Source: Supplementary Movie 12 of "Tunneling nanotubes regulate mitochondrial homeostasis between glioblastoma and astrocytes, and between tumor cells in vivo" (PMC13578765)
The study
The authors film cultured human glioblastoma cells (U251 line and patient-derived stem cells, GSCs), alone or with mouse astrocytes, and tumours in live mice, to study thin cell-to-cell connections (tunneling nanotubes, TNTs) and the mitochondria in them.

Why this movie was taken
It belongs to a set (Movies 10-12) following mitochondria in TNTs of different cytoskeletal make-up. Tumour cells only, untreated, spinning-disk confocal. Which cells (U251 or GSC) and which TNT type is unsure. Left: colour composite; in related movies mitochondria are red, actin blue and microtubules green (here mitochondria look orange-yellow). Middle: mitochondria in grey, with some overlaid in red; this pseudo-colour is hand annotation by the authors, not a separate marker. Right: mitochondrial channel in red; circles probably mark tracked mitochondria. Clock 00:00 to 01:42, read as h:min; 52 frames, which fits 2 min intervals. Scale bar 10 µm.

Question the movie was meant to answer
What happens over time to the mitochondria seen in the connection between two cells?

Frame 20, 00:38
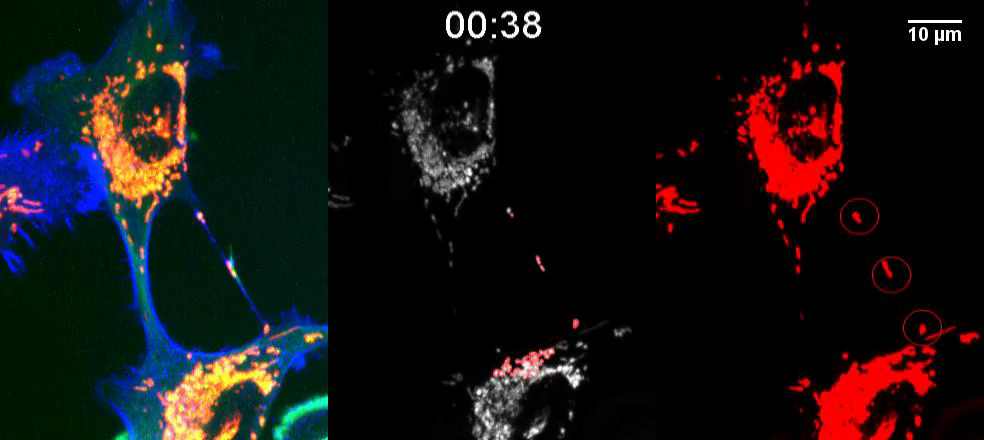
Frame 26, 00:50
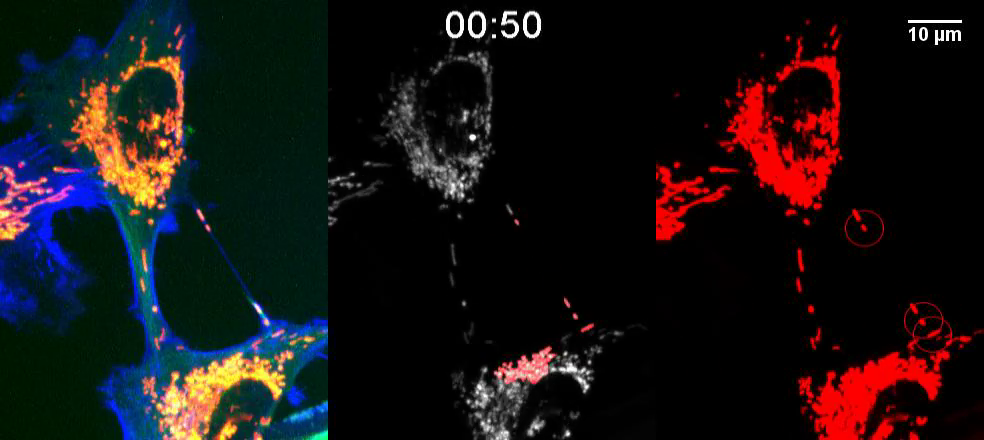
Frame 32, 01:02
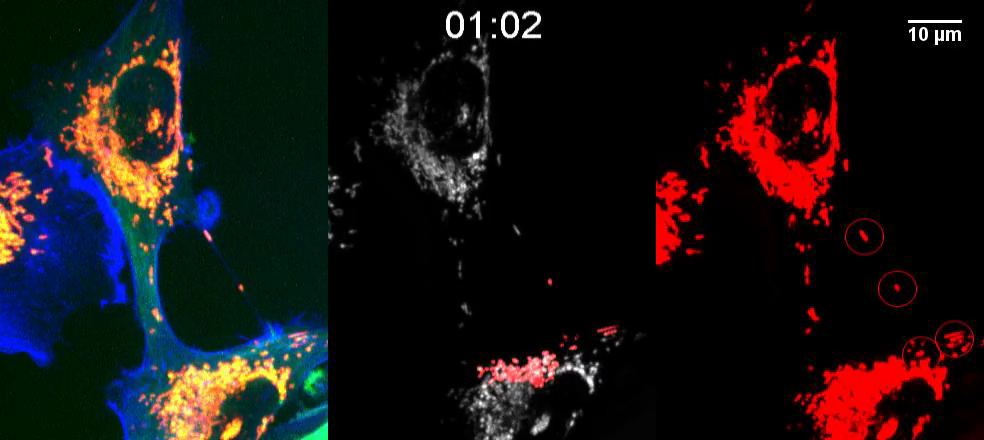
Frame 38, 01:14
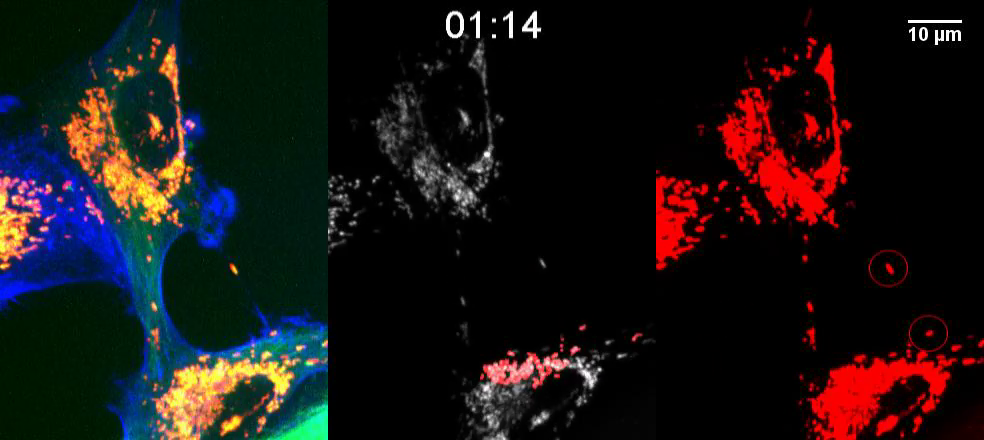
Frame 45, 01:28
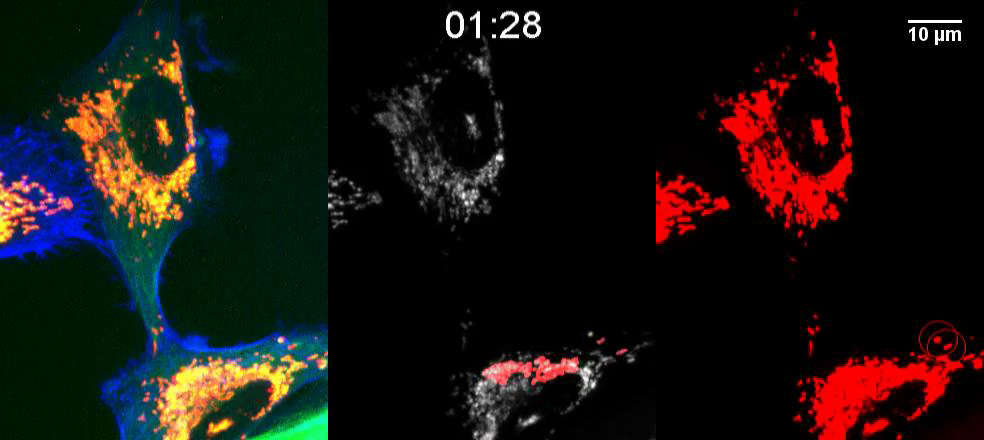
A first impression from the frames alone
Mitochondria run faster and more steadily as the bridge loses visible cytoskeleton. Frames: while actin is strong and the tubulin-rich segment is present, mitochondria creep and stall. Actin falls to about a quarter between 00:44 and 00:58 with almost no tubulin signal left. Yet the fourth piece then runs about 2-3 µm per interval at first and the fifth later reaches 5-6 µm per interval. Established: motors need tracks, but one or a few filaments could be below detection. Inference: dense actin or the segment may have tethered or obstructed cargo, or movement may come from membrane flow or tube shortening. The inverse relation is unexpected if visible cytoskeleton simply means better transport.

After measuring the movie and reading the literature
Mitochondria keep moving as their bridge thins
In one thin bridge between two tumour cells the actin fades and the bridge is then lost, and the last two mitochondria cross somewhat faster than earlier ones on average, but within each track speed did not significantly follow the local actin.

Tests that would settle cause could not be run: there is no drug, membrane marker, faster imaging or set of many bridges. What follows is one bridge with two late mitochondria, and one bridge each in two other movies.

A thin bridge carries mitochondria from an upper to a lower tumour cell. The first reader saw late mitochondria run faster although the bridge had lost most visible cytoskeleton.

The actin loss is real: bridge actin falls from 80 at frame 24 to 22 at frame 30, while the neighbouring arm loses 13%, with negligible drift and no repeated frames. The tubulin part is different from described. Away from one compact clump there was little tubulin from about frame 10. What changed is that the clump left, with its own mitochondria.

Late pieces are faster on average: medians 1.7 and 1.2 µm per 2 min against 0.0-0.9 for the three earlier groups. But piece 4 alone runs steadily. Piece 5 stalled for about 12 min in the same thinned bridge, and exceeded 5 µm in one step. Mitochondria on the clump already moved 1.9-3.5 in frames 23-27, with half or more of the actin present.

Statistics point both ways. Pooled speed and actin are negatively related (rho -0.39), as is the whole of piece 5 (-0.60) and, weakly, piece 4 with its arrival steps (-0.46). Allowing for slow drifts in time, no track is significant (circular-shift P 0.21-0.60), and before the bridge is lost rho is -0.01, -0.15 and -0.07. These tracks are short, so a moderate effect could be missed.

Piece 5's fastest steps coincide with bridge signal falling to background, leaving a short stub on the lower cell. Retraction may have helped, though a faint trace still lay behind it at frame 39. Earlier motion was not bulk flow, since the two pieces moved at different speeds.

Movies 8 and 11 show the same time trend (rho -0.61; -0.40 and -0.49; not shift-tested), but in both bridges age and actin change together, and in Movie 11 one piece mostly stalls while actin disappears.

I favour ordinary stop-and-go transport in an ageing bridge (about 60%). The paper reports stops, a median maximum of 16 nm/s and a highest of 60; these pieces show about 17 and at most 47. Release from docking is possible (about 20% in any form). It is a known idea: in B-lymphoma nanotubes blocking some motors slightly raised speed, and high nocodazole made mitochondria leave faster; in cardiac nanotubes nocodazole slowed them.

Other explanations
1. Release from tethering or obstruction by dense actin or by the clump (about 20%). For: piece 4 starts within a few frames of the clump's run and the actin fall; Movie 8 rho -0.61 (n = 16 steps, nominal P 0.011), Movie 11 -0.40 (P 0.06) and -0.49 (P 0.19); none of these three was shift-tested. Against: piece 5's stall at low actin; in Movie 11 the second piece mostly stalls in frames 5-14 while actin falls 50 to 10, and the lead piece makes 1.2-2.6 at actin 58-142 with strong tubulin. Group A crept in tubulin-free bridge, so tubulin loss cannot explain its slower pace.
2. Membrane flow or tube shortening (about 15% as main cause of any part; most plausible for piece 5 in frames 38-41). Against earlier: simultaneous steps of pieces 4 and 5 differ (2.2 vs 0.3; 1.5 vs -0.3), rho 0.30, P 0.37, n = 11. For later: bridge actin goes 22, 8, 5, 3 and a stub with the mitochondrion remains on the lower cell. Against later: a faint trace 4-10 units above background persists behind piece 5 at frame 39, so severing before the run is not shown.
3. Bleaching, focus, drift or splicing (about 3%): arm control, drift, frames.
4. Undetected filaments as tracks: compatible with all the above; the paper's cryo-EM finds individual tubes of 60-120 nm with actin alone or actin plus microtubules.

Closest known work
PMC11011538 (opened by passages), nearest: B-lymphoma nanotubes; 20 µM nocodazole made mitochondria immediately faster and most left the tubes, 10 µM slowed them (28.2 to 21.1 nm/s); blocking dynein, myosin II or V slightly raised speed, with lost docking and more uniform motion offered as a reason. Differs: drugs, another cell, no actin fading followed in one bridge.
PMC5833423 (opened by passages): cardiac nanotubes, saltatory, mean 17.5, maximum 256 nm/s; nocodazole cuts 22.3 to 3.8 nm/s; actin loss breaks tubes. Same speeds; microtubule loss slows.
PMC13578765 (source, opened by passages): same speeds and pauses.
PMC9065997 (listing only): Myo19 carries mitochondria on actin.
Left as new: only a time-resolved description of mitochondria still crossing one spontaneously thinning bridge.

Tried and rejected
Pooled speed-actin correlation: rejected as evidence because it mixes pieces and time; circular shifts within tracks were not significant but are weak. Positive control: the same kymograph recovers the visible clump travelling down the bridge. Automatic maximum in Movie 8 jumped to the cell edge after frame 18; replaced by a continuity track. Green signal on pieces 4 and 5 not used, as mitochondria appear strongly in green. Higher local actin beside piece 4 in frames 35-37 may include the lower cell's edge, so it carries little weight. Group A is a cluster whose members were not tracked singly. Movie 6 shows crossing in a shaft without visible actin, but display thresholding may hide it, so not counted.

